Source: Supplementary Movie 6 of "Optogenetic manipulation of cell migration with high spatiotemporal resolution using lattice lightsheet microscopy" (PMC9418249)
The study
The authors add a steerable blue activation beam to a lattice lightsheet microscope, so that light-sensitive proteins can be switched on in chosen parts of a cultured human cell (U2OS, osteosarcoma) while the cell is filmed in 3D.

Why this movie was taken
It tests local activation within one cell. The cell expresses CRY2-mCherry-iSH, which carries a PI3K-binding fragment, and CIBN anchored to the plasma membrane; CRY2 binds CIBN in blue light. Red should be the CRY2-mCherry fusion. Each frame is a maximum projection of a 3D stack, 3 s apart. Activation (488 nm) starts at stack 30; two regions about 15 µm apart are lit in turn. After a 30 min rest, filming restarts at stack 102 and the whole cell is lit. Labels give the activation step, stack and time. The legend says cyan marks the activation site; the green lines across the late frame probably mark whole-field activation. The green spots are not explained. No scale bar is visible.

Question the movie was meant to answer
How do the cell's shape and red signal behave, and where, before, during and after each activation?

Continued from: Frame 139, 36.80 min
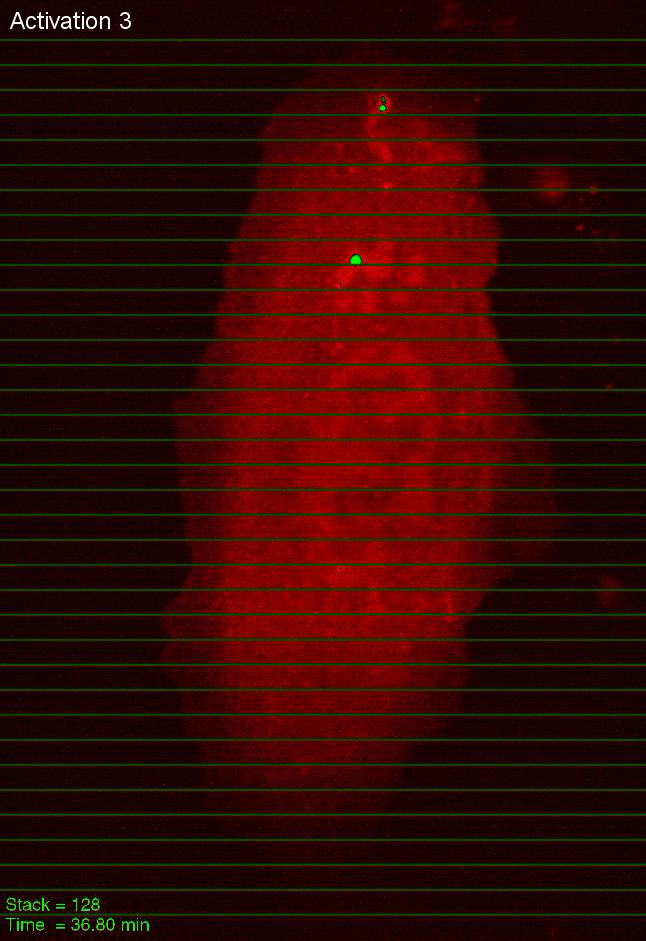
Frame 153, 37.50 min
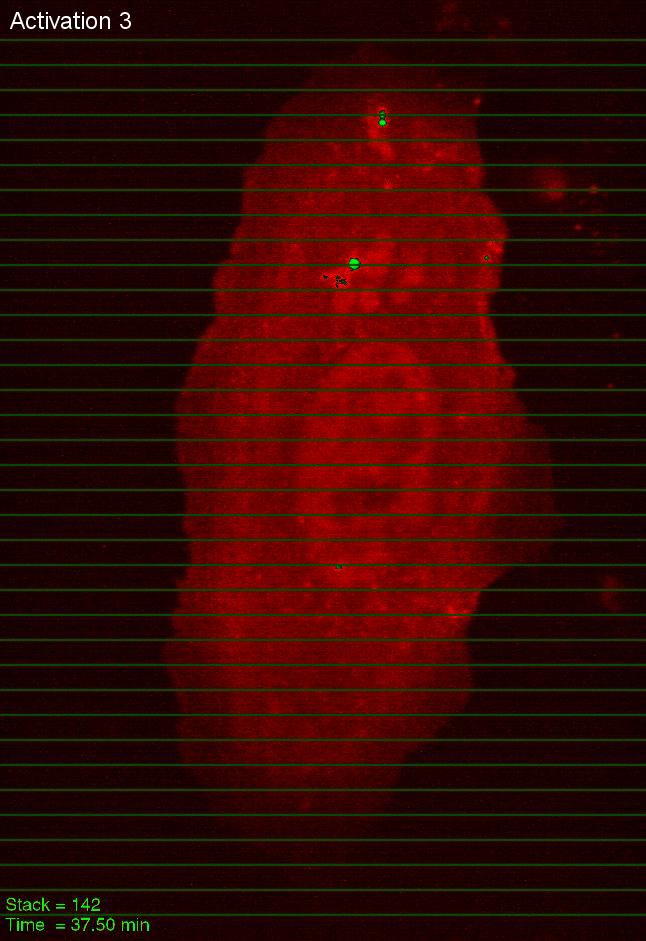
The cell adds protrusion to continuing recruitment: thin margins keep gaining fusion while several edges push outward. They stay fairly smooth until about 37.15 min, roughly 40 s after whole-cell light began. By 37.25 min the second-site flank opposite the broad lamella forms scallops, which widen along the margin toward the nucleus, while the other second-site flank bulges and gains bright folds; both have advanced by about 0.3 to 0.5 µm. The farthest advance is at the first site, where one lobe loses its notch as its margin smooths and extends about 1 µm tipward, although brightening of a dim margin may exaggerate it. This lag again fits PIP3 build-up before actin assembly. After a minute of its own light the second site had no comparable bulge, so its quicker response now weakens the earlier stiff-cortex idea and favours competition for fusion and PI3K, although the light dose differs.

Protrusion is uneven despite widespread recruitment: the broad lamella hardly advances. Local actin and adhesion probably decide which edges move.

The nucleus stands out more clearly, supporting cytosolic depletion. Beside the fixed spot, the streak grows into a bright, irregular cluster, perhaps a dorsal fold or clustered CRY2 on membrane. The spot near the second-site tip reverses toward the nucleus late, so its tipward run was not sustained.

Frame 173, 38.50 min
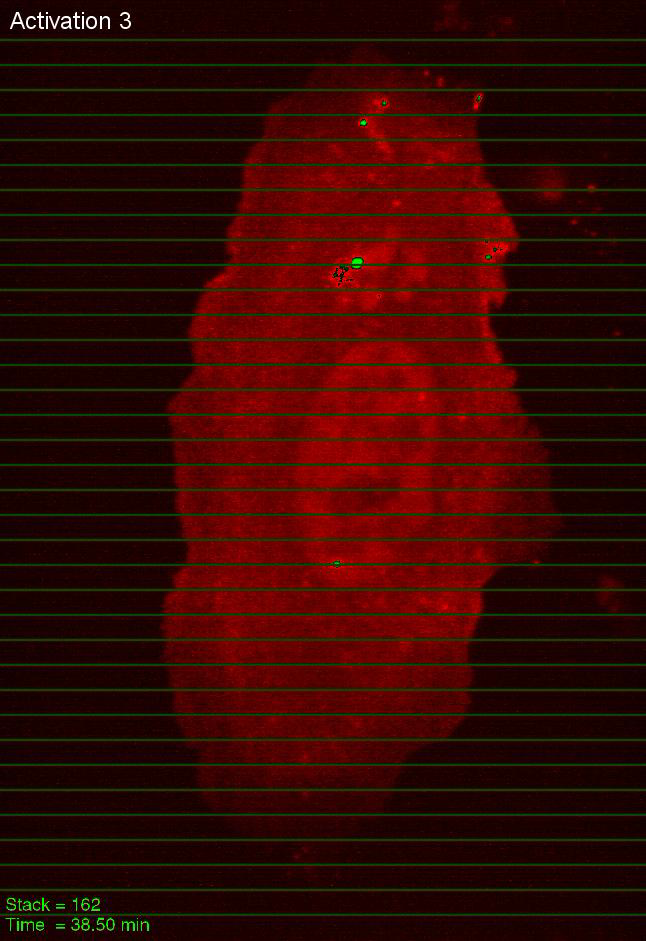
The cell now protrudes from more of its edge, although still in patches. On the flank opposite the broad lamella, the scallops merge and shift toward the nucleus; after about 38.15 min one swells into a rounded lobe with an abrupt shoulder behind it, about 0.7 µm farther out, and the margin beside the nucleus advances slightly. On the other second-site flank, a bulge moves outward and its bright folds multiply, while a notch deepens on its nuclear side. The first site joins in with opposite movements: one flank pushes out a new bulge by about 0.6 µm, while the other gains on its nuclear side and loses much of its recent tipward extension. Advance beside withdrawal fits local actin waves and ruffling under sustained PI3K recruitment, though actin is unlabelled. The broad lamella again barely moves even as it brightens, so recruitment alone does not set where the edge advances.

The nucleus remains distinct and the margins stay sharp, so fusion remains bound to membrane. The cluster beside the fixed spot keeps changing shape without dispersing, favouring a dynamic dorsal fold over a static aggregate. Tubular endosomes remain possible, because membrane-recruited iSH2 can itself drive clathrin-dependent endocytosis in other cells (PMC10960865). The second-site-tip spot travels toward the nucleus, then back tipward and sideways, consistent with continuing bidirectional transport.

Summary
The cell carries a light-operated route from cytosol to membrane: blue light binds CRY2-mCherry-iSH to CIBN, presumably bringing PI3K, which makes PIP3 and promotes actin-based protrusion. Only the fusion is labelled, so the later steps are inferred.

The fusion stayed cytosolic and unbleached until light reached the first site at 1.00 min. It gathered on nearby membrane within about 10 s, draining the nearer tip and the cytoplasm beside the nucleus, and lobes grew from about 2.0 min. Light crossed the nucleus at about 3.05 min, probably with a short unfilmed pause. Fusion enriched there more slowly, and only weak scallops followed near 4.7–5.05 min; the first lobes kept remodelling. By 35.50 min, after unfilmed dark, the fusion was cytosolic again; one first-site flank had withdrawn, while the other kept a thin, dim sheet. Whole-cell light from 36.50 min shifted about two thirds of the fusion that moved in the first 20 s by 36.60 min. Patchy protrusions began near 37.15 min and were still changing at 38.50 min, leaving the cell broader with sharp margins.

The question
The movie answers this partly. It clearly shows local, reversible and repeatable recruitment: diffuse fusion at 0.00 and 35.50 min, local enrichment with lobes at 2.35 min, and widespread redistribution by 36.60 min. Shape change lags recruitment and is more confined, first around site one, then weakly at site two (5.05 min), then at several margins of both sites under whole-cell light (37.50–38.50 min). Recruitment reverses more completely than shape.

Speeds fit the proposed route: in HEK293 cells a similar switch is recruited with a half-time near 7 s, raises a PIP3 reporter with one near 25 s and reverses with one near 5 min (PMC3737352). In the paper's Movie 7, a related cell with an actin marker forms actin-rich ruffles at the lit spot.

Recovery was unfilmed, imaging settings probably changed across it, and nothing follows the third activation. The second response overlaps the first, so their independence is unresolved. Newly loaded thin margins can mimic spreading. Without a light-only control or PIP3 and actin labels in this cell, PI3K causation remains likely but unproven; iSH2 also has effects independent of PI3K catalysis, including endocytosis (PMC10960865).

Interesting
1. The nucleus switches from slightly dimmer than or equal to the cytoplasm to brighter after recruitment (3.10 and 38.50 min). Nuclear fusion probably leaves too slowly to follow cytosolic depletion. I am fairly confident, though overlying membrane could contribute. Optical sections and nuclear photobleaching would test this; a nuclear export signal should abolish the contrast.

2. The second site loaded more slowly and responded weakly after the first, but sooner and more strongly under whole-cell light. The first site may retain limited fusion and PI3K, or dose may differ. My confidence is low to moderate, from one cell. Reversing the order, matching doses and varying the dark interval would separate these explanations.

3. Loaded margins differ: the broad lamella beside the nucleus barely advances while other edges bulge, and first-site lobes shift in opposite directions after their light leaves. Local actin or adhesions probably set where edges move. The patchiness is clear, the cause uncertain. Imaging PIP3, actin and paxillin together, with PI3K or Arp2/3 inhibition, would test it and distinguish lamellipodia from blebs.

